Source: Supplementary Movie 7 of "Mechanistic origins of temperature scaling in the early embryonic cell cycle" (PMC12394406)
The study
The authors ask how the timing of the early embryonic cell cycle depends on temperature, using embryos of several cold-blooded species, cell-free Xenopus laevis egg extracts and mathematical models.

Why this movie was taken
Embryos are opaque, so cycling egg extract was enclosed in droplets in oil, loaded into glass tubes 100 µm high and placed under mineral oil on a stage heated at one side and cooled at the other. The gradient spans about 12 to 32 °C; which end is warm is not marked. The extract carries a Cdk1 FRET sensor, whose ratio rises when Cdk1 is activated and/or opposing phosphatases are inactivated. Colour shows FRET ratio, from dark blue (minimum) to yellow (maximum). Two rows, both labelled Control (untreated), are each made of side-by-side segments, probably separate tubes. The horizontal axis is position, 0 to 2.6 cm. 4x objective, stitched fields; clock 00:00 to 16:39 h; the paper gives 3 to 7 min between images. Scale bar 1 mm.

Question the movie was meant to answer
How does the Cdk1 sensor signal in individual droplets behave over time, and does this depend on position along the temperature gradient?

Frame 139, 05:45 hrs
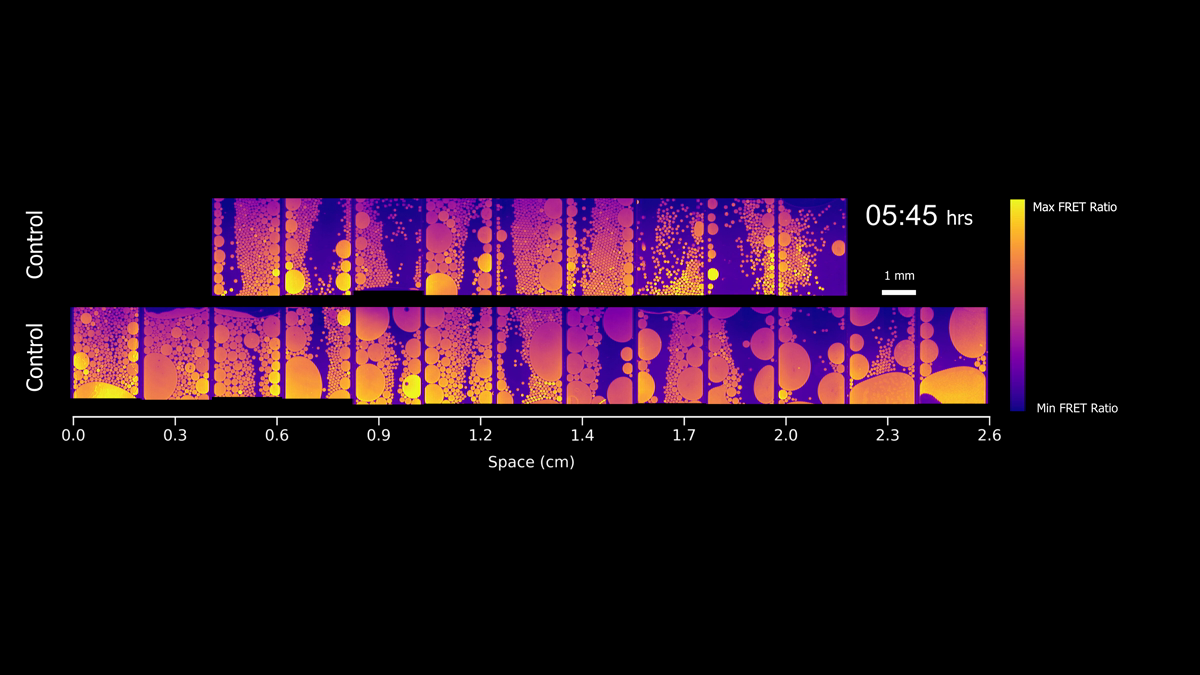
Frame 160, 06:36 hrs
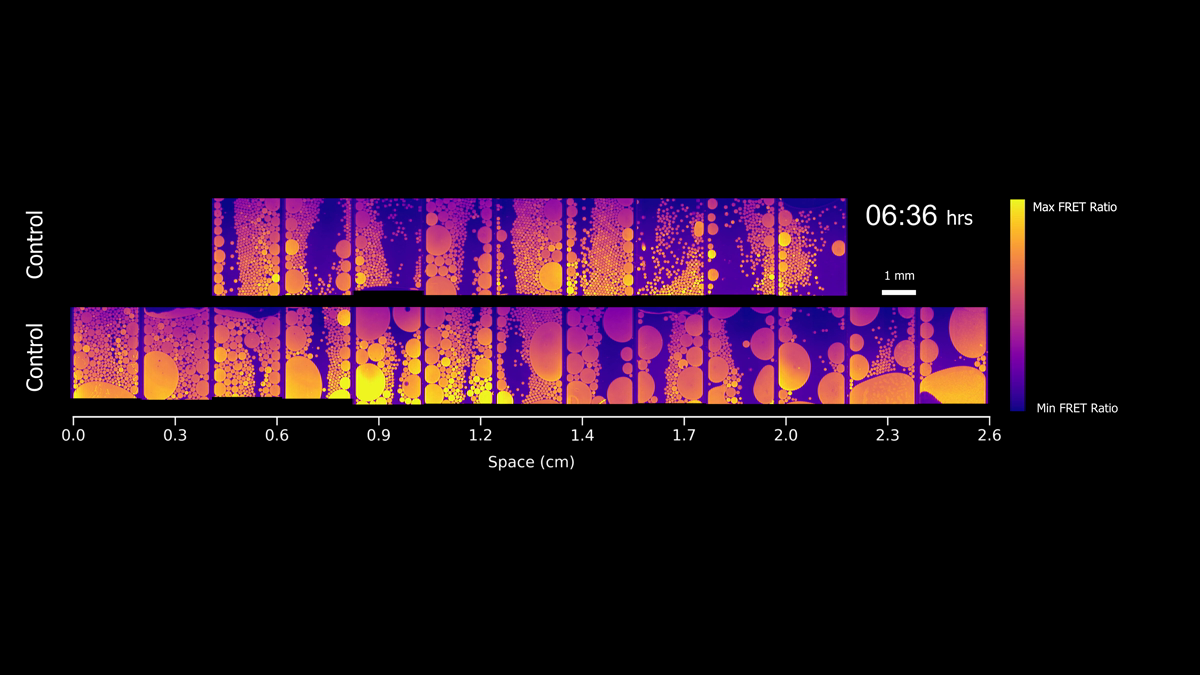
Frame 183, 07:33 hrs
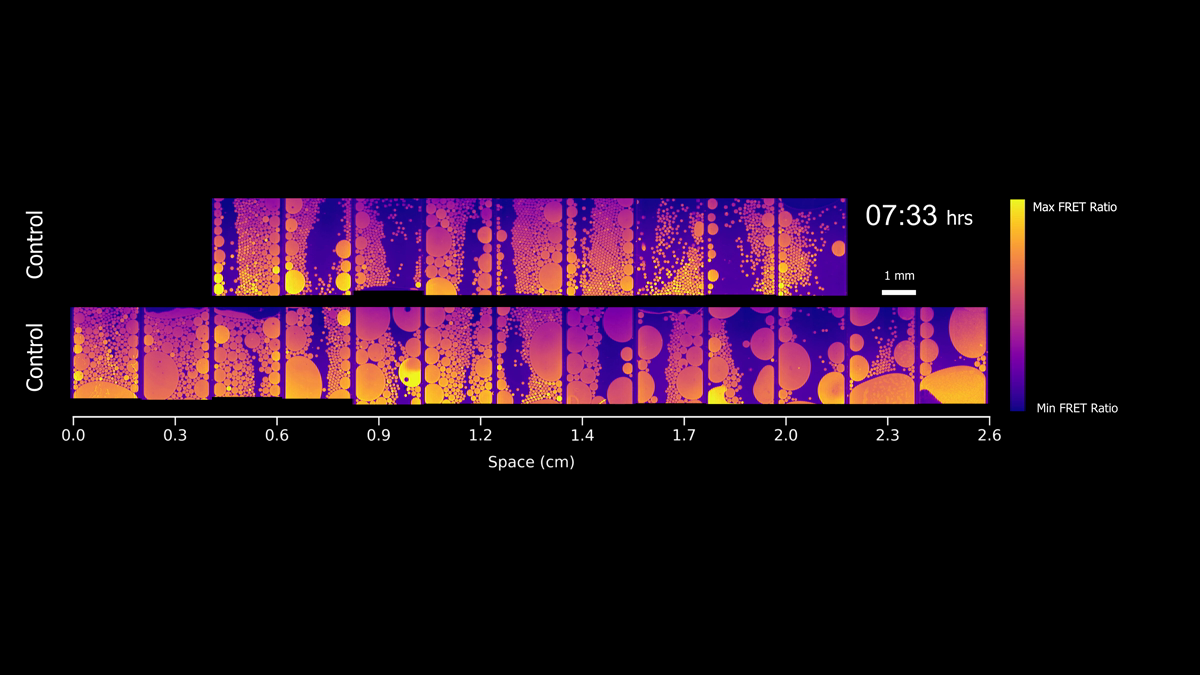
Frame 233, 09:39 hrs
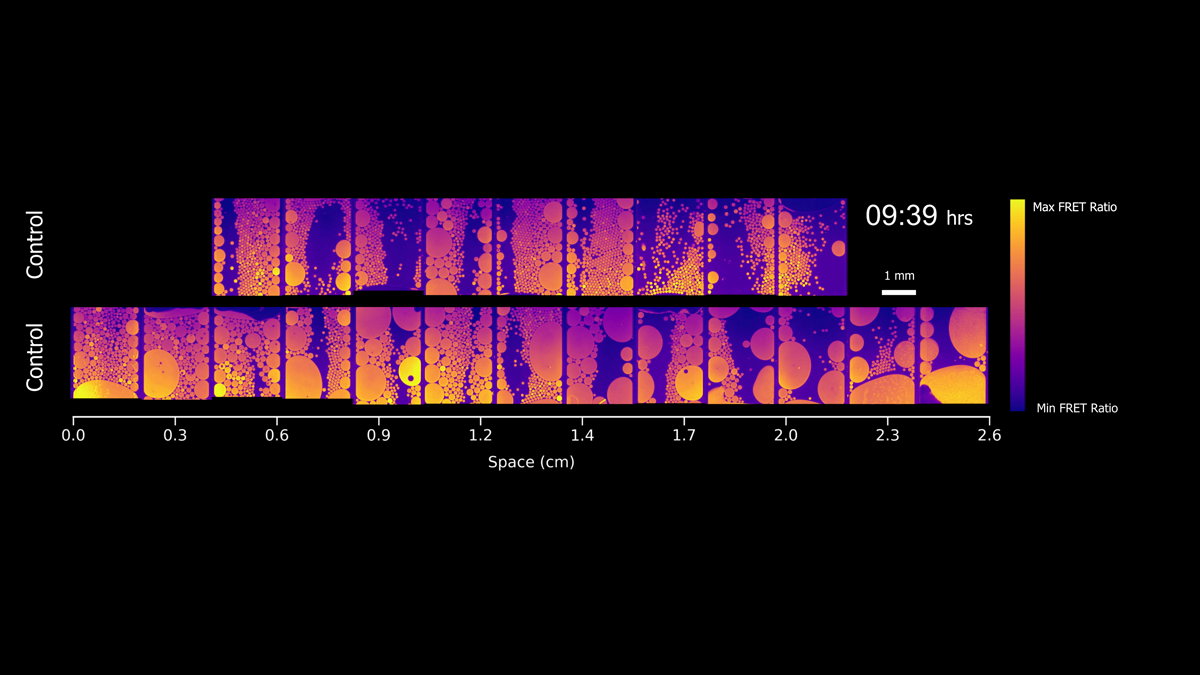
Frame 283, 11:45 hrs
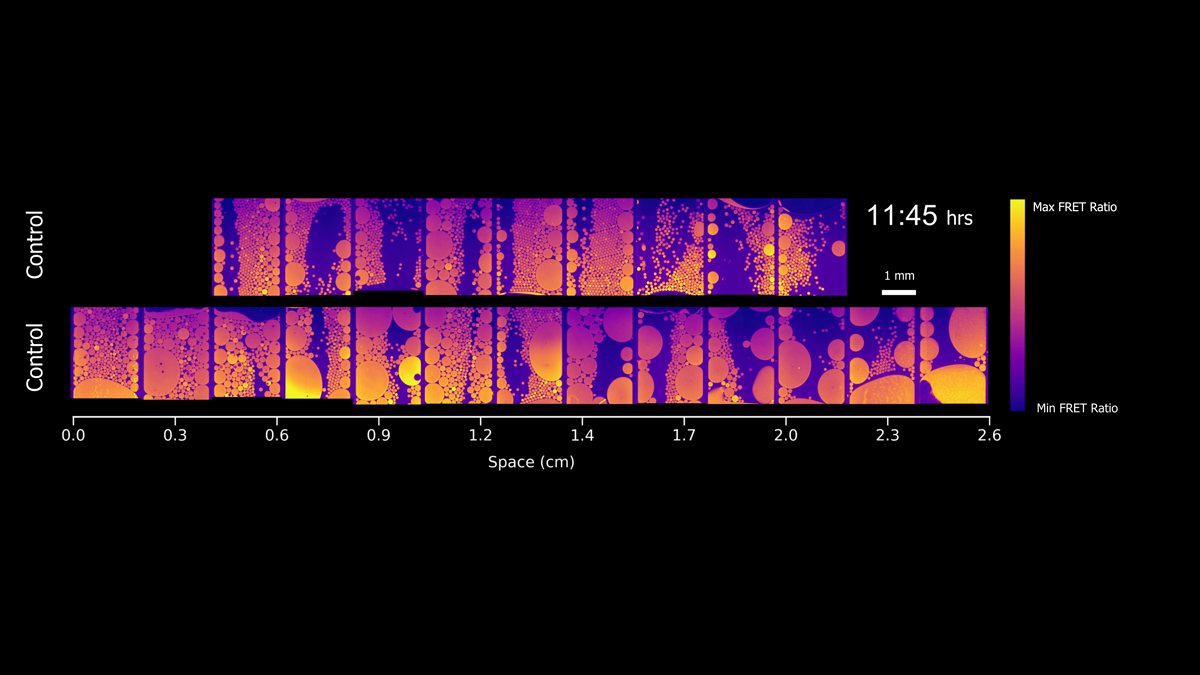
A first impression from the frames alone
Two unequal droplets keep firing together for five sampled rounds while their period nearly doubles. Seen: both are high together at 05:12, 07:06, 09:03, 11:24 and 14:15, and low together at 05:45, 07:33, 08:33, 10:27, 12:48 and 14:45. The intervals lengthen from about 115 to about 170 min without obvious slippage. At 0.88 and 1.0 cm, a pair in the next tube loses step within hours. Staying locked through such strong slowing, at different volumes, is unexpected for independent drifting clocks. Inference: either their slowing rates match by chance, or something passes between them (a small oil-soluble molecule, a transient bridge) or acts on both. Sparse sampling could hide a lag of 10-20 min.

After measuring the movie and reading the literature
Two neighbouring droplets slip slowly; not locked
Two extract droplets that seemed to fire together for hours in fact slide steadily past each other by 15 to 23 minutes, a drift matched or beaten by 22 of 58 droplet pairs on the same tube wall, so one extract, a shared start and nearly one temperature are enough to account for it.

Cell-cycle extract sealed in droplets keeps time by itself, so two droplets staying in step while both slow down could mean that something passes between them. The first reader saw this in one large fused droplet and a smaller one above it. The test that would settle it, a barrier or another oil, cannot be run on a movie; I could only compare pairs.

With all 334 unique frames, the two do peak close together in 8 of 8 rounds while their period roughly doubles. But they are not locked. At the edges that face each other the small droplet leads by 9 min, then 6, coincides near 7 h, and then trails by 3, 6 and 13 min; 5 of 5 steps go one way. Half-hourly sampling had hidden this. The droplets do not touch directly after the fusion either: oil and tiny droplets lie between.

Nor is the small slip unusual. Of 83 tracked droplets, 52 had regular peaks. On the same wall of a tube, 22 of 58 pairs drift as little or less: 6 of 15 touching and 16 of 43 apart. Touching pairs step back towards zero lag no more often (13 of 53 steps) than separated ones (38 of 170). One touching, near-equal pair slips by 251 min, more than a cycle. Drift grows with offset along the gradient, not across it, and 48 opposite-wall pairs drift 62 min at the median. The reader's contrast pair sat on opposite walls.

Some results lean the other way. Touching pairs cross zero lag more often, 8 of 15 against 12 of 43 (p=0.11), and six unequal touching pairs drift less than 19 unequal separated ones, 12.6 against 17.8 min. Only 7 of 15 touching and 22 of 43 separated pairs drift in one direction throughout. The comparison would probably catch coupling that cut drift to a fifth (power 0.92) but not to a half (0.40). Strong locking of this pair is therefore contradicted; weaker coupling is merely unsupported, and I give it 5%.

Slowing is common: over five intervals the median of 45 droplets lengthened 1.7-fold. The source paper reports lengthening periods, and PMC5922972 reports the same in extract droplets and models it as energy depletion. That temperature and shared ageing cause the similar slowing here is inference. The source figures opened (Figs 4, 5, 7, S7-S9) show no pair lags. What is left as new is only the lag measurement, with no coupling detected.

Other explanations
1) Oil-borne messenger or bridge that locks the pair (about 2%). For: 8/8 near-coincident rounds. Against: lag passes through zero in this pair; touching pairs show no stronger return. 2) Weak or moderate coupling that slows slip without capture (about 5%). For: more zero crossings among touching pairs, 8/15 against 12/43, and smaller drift in 6 unequal touching pairs. Against: no difference overall; but power only 0.40 for a halved drift. 3) Phase reset by the fusion (about 3%). For: fusion occurs at a shared peak. Against: the sites of both droplets already peaked together in rounds 1-2. 4) Display artefact (about 2%): repeated frames removed; half-height timing survives saturation in the small droplet, while the large droplet is partly clipped. The reader's contrast pair is unmatched: opposite walls, and one member gives an extra peak at 453 min after 411, perhaps a fusion (not verified).

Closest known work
Nearest opened: PMC5922972 (passages; eLife 2018). Same: Xenopus cycling extract in surfactant-stabilised droplets, period rising over time (modelled as energy depletion), size effects weaker in larger droplets. Different: no temperature gradient; no pair lags in the parts read. PMC12394406 (passages opened): this experiment, lengthening period and temperature dependence, no pair lags. Left as new: only the pair-lag measurement itself, which finds no detected coupling in 15 touching pairs; no new biology. Not opened: PMC6107623 (contacted Belousov-Zhabotinsky droplets) and PMC3403058 (modelled coupled cell-cycle oscillators).

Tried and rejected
Correction to my first draft: I had blamed the 235-277 min drifts of pairs with droplet 79 on misnumbered peaks. Its peaks (55, 133, 224, 333, 469, 651, 889 min) are regular, so it is a genuinely slow droplet; results are given with and without it. First segmentation failed and was replaced (83 droplets; 52 regular). Contact as predictor of locking: no difference found, limited power. Droplet size as predictor of slowing: rho 0.18, p=0.25. Zero crossings and unequal-size pairs lean towards coupling, but are small and not significant or untested.

